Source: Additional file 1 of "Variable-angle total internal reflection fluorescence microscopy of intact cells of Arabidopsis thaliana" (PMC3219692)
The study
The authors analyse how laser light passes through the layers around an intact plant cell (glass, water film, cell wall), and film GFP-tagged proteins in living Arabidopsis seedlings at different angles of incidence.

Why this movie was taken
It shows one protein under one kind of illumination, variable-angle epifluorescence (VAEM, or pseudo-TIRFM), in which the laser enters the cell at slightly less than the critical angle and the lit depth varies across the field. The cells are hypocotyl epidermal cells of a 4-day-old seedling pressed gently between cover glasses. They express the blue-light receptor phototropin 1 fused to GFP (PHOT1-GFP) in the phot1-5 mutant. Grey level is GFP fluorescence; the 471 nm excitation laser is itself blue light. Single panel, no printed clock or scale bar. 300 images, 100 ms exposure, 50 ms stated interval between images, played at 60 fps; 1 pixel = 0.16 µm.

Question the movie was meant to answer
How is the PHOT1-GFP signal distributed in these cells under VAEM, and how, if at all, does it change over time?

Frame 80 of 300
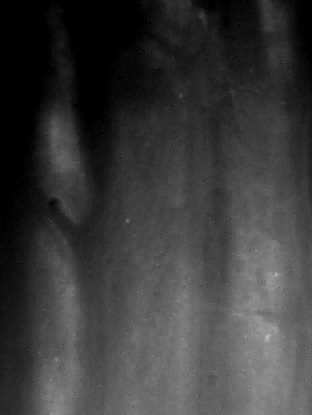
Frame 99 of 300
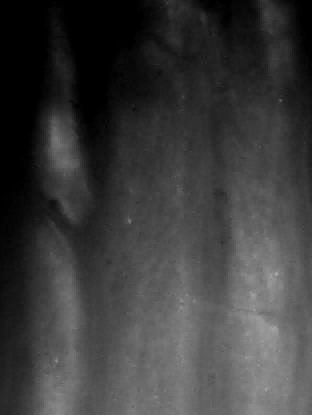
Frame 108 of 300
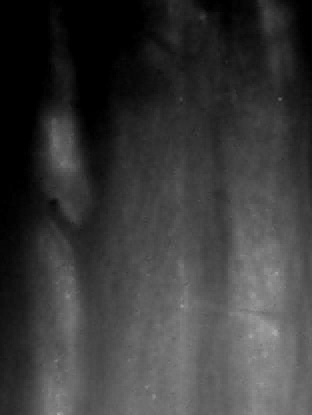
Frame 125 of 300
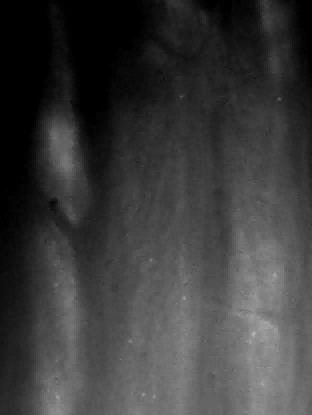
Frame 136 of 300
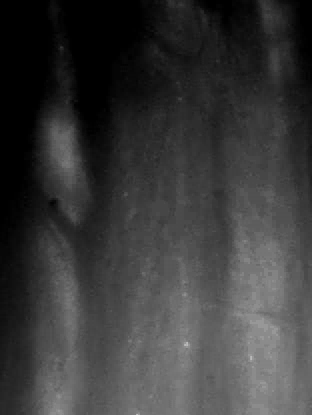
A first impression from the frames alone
One cell brightens and recovers twice, each time narrow region first and spindle second. Seen: the narrow region goes from a thin, irregular trace (frame 1) to an evenly filled taper (about frames 86-103 and 235-268), and falls back each time. The notes measured near-doubling, with the spindle following about 1.5 s later. The cell across the oblique gap and the middle file show no matching rise, so laser drift, bleaching or whole-tissue refocusing cannot explain it. Inference: a slug of cytoplasm moving along the cell would give the order. A cell-autonomous change in turgor or wall contact with the glass would give the confinement to one cell. A local rise in membrane-bound PHOT1 is least likely because the change reverses. Two cycles do not establish a rhythm.

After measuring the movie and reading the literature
A glowing cytoplasm strand sweeps across one cell
The thin end of one plant cell brightens twice within a minute; in the second event the light is a streak that slides sideways and spreads, most likely a strand of moving cytoplasm rather than a pulse travelling down the cell or more of the receptor protein.

Two things should be said first. This is one cell in one movie, with two brightening events, and only the second shows a clear moving streak. And no marker or drug test exists here, so that the streak is cytoplasm is inferred.

The narrow upper part of the left-hand cell does brighten and fade twice. Mean grey goes from 8.6 to 15.2 near frame 93, back to 7.7, and to 15.9 near frame 245. Neighbouring cells stay within a few percent in the event windows, apart from slow bleaching; edges move less than a pixel; and the movie's keyframes alone show both peaks. 'Near-doubling' overstates it, because the dim edge is clipped to black.

The reported order holds only in part. In both events the neck leads, and the narrow region and upper spindle follow within a few frames of each other or of the neck. Only the lower spindle is late, and after the first event it stays bright. No front runs from the narrow region into the spindle.

Averages hid the shape. In the second event the light starts as a streak at the right of the neck. It narrows by half as its peak nearly doubles, slides about 2 um left in 26 frames, then spreads into a dim sheet. Meanwhile some of the same taper darkens below baseline. That is redistribution, which even contact with the glass would not give. The first event is different: two bands drift left, one drifts right, and the rise is more even, so contact or turgor remains possible there. Between the events a bright spot runs down the taper at about 2-4 um/s, near published myosin-driven speeds.

The best account is a cytoplasmic strand sliding through the lit layer and flattening out: about 80% for the second event, 60% for the first. The background is established: strands and sheets remodel constantly in such cells, and phot1 moves to the cytosol in blue light. The first reader was right to suspect moving cytoplasm, but the axial slug is not supported.

The paper discusses spots only, and Figure 3A is nearly black where this happens. A detector that finds the second event here finds nothing comparable in the other three movies, apart from one dim hit in the TIRFM CLC movie, but none pairs this protein with this illumination. The finding is ordinary cell biology with a useful caution: here, a reversible regional change in PHOT1-GFP brightness is probably movement, not more receptor. A cytosolic red marker and latrunculin B would test it.

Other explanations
1. Turgor change or wall contact with the glass. For: one cell only; event 1 is a fairly even rise; in event 2 the left margin moves out 3-5 px and the tip (y0-20) fades. Against: in event 2 parts of the taper darken while others double, and the bright part narrows and travels. About 14% overall, mainly for event 1. 
2. Axial slug of cytoplasm from narrow region to spindle (first reader). For: lower spindle late in 2 of 2 events. Against: the neck leads in 2 of 2; no continuous front crosses y0-175; the lower spindle keeps its gain after event 1. About 10%. 
3. Focus, laser or stage. For: two middle-file patches correlate loosely. Against: neighbours within a few percent, fixed edges still. About 4%. 
4. Compression or display. Against: keyframes show both peaks and the streak; clipping does inflate the fold change. About 2%. 
5. Local gain of membrane PHOT1. Against: reverses within seconds and, in event 2, moves as a streak. About 2%.

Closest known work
Nearest: PMC4411111 (opened in part): Arabidopsis vacuoles remodel constantly, with transient mobile transvacuolar strands and sheets attributed to actomyosin; strands counted in hypocotyls of 4-day seedlings; free GFP can label strand tips. Same: process, tissue and age. Differs: no PHOT1, no VAEM, no trace of regional brightness. It cites Hoffmann and Nebenfuhr 2004 on strand rearrangement in BY-2 cells (not opened). 
PMC4591342 (opened in part): organelle and cytosol-tracer means 0.6-1.5 um/s, MyoB compartment about 3 um/s. Same kind of speed; different species. 
PMC4071840 (opened in part): says phot1 moves to the cytosol in blue light; shows phot2-GFP in cytoplasmic strands. Different protein, still images. 
PMC5853057 (opened in part): with VAEM at lower angles, cytoplasmic and organelle signal enters the image. Same technique; regional brightening not found in the passages read. 
PMC1190192 (opened in part): strands and tonoplast furrows in tobacco cells. 
PMC5215551 (opened in part): PHOT1-GFP hypocotyl apex; nothing relevant found. 
Left as new: one instance of PHOT1-GFP regional brightness in VAEM changing about twofold as such a streak passes.

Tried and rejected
Axial travelling front: kymograph and half-rise times give no single direction. Rhythm: two peaks about 150 frames apart cannot show one. Whole-field cause: rejected by neighbours and drift, with the loose middle-file correlations noted. Compression: rejected by keyframes. Even brightening by contact: rejected for event 2 by the pixel ratios, not for event 1. Lag in seconds not stated firmly: the stated exposure and interval allow 100-150 ms per frame. A weak or slow strand could escape the detector in the dim TIRFM movies.

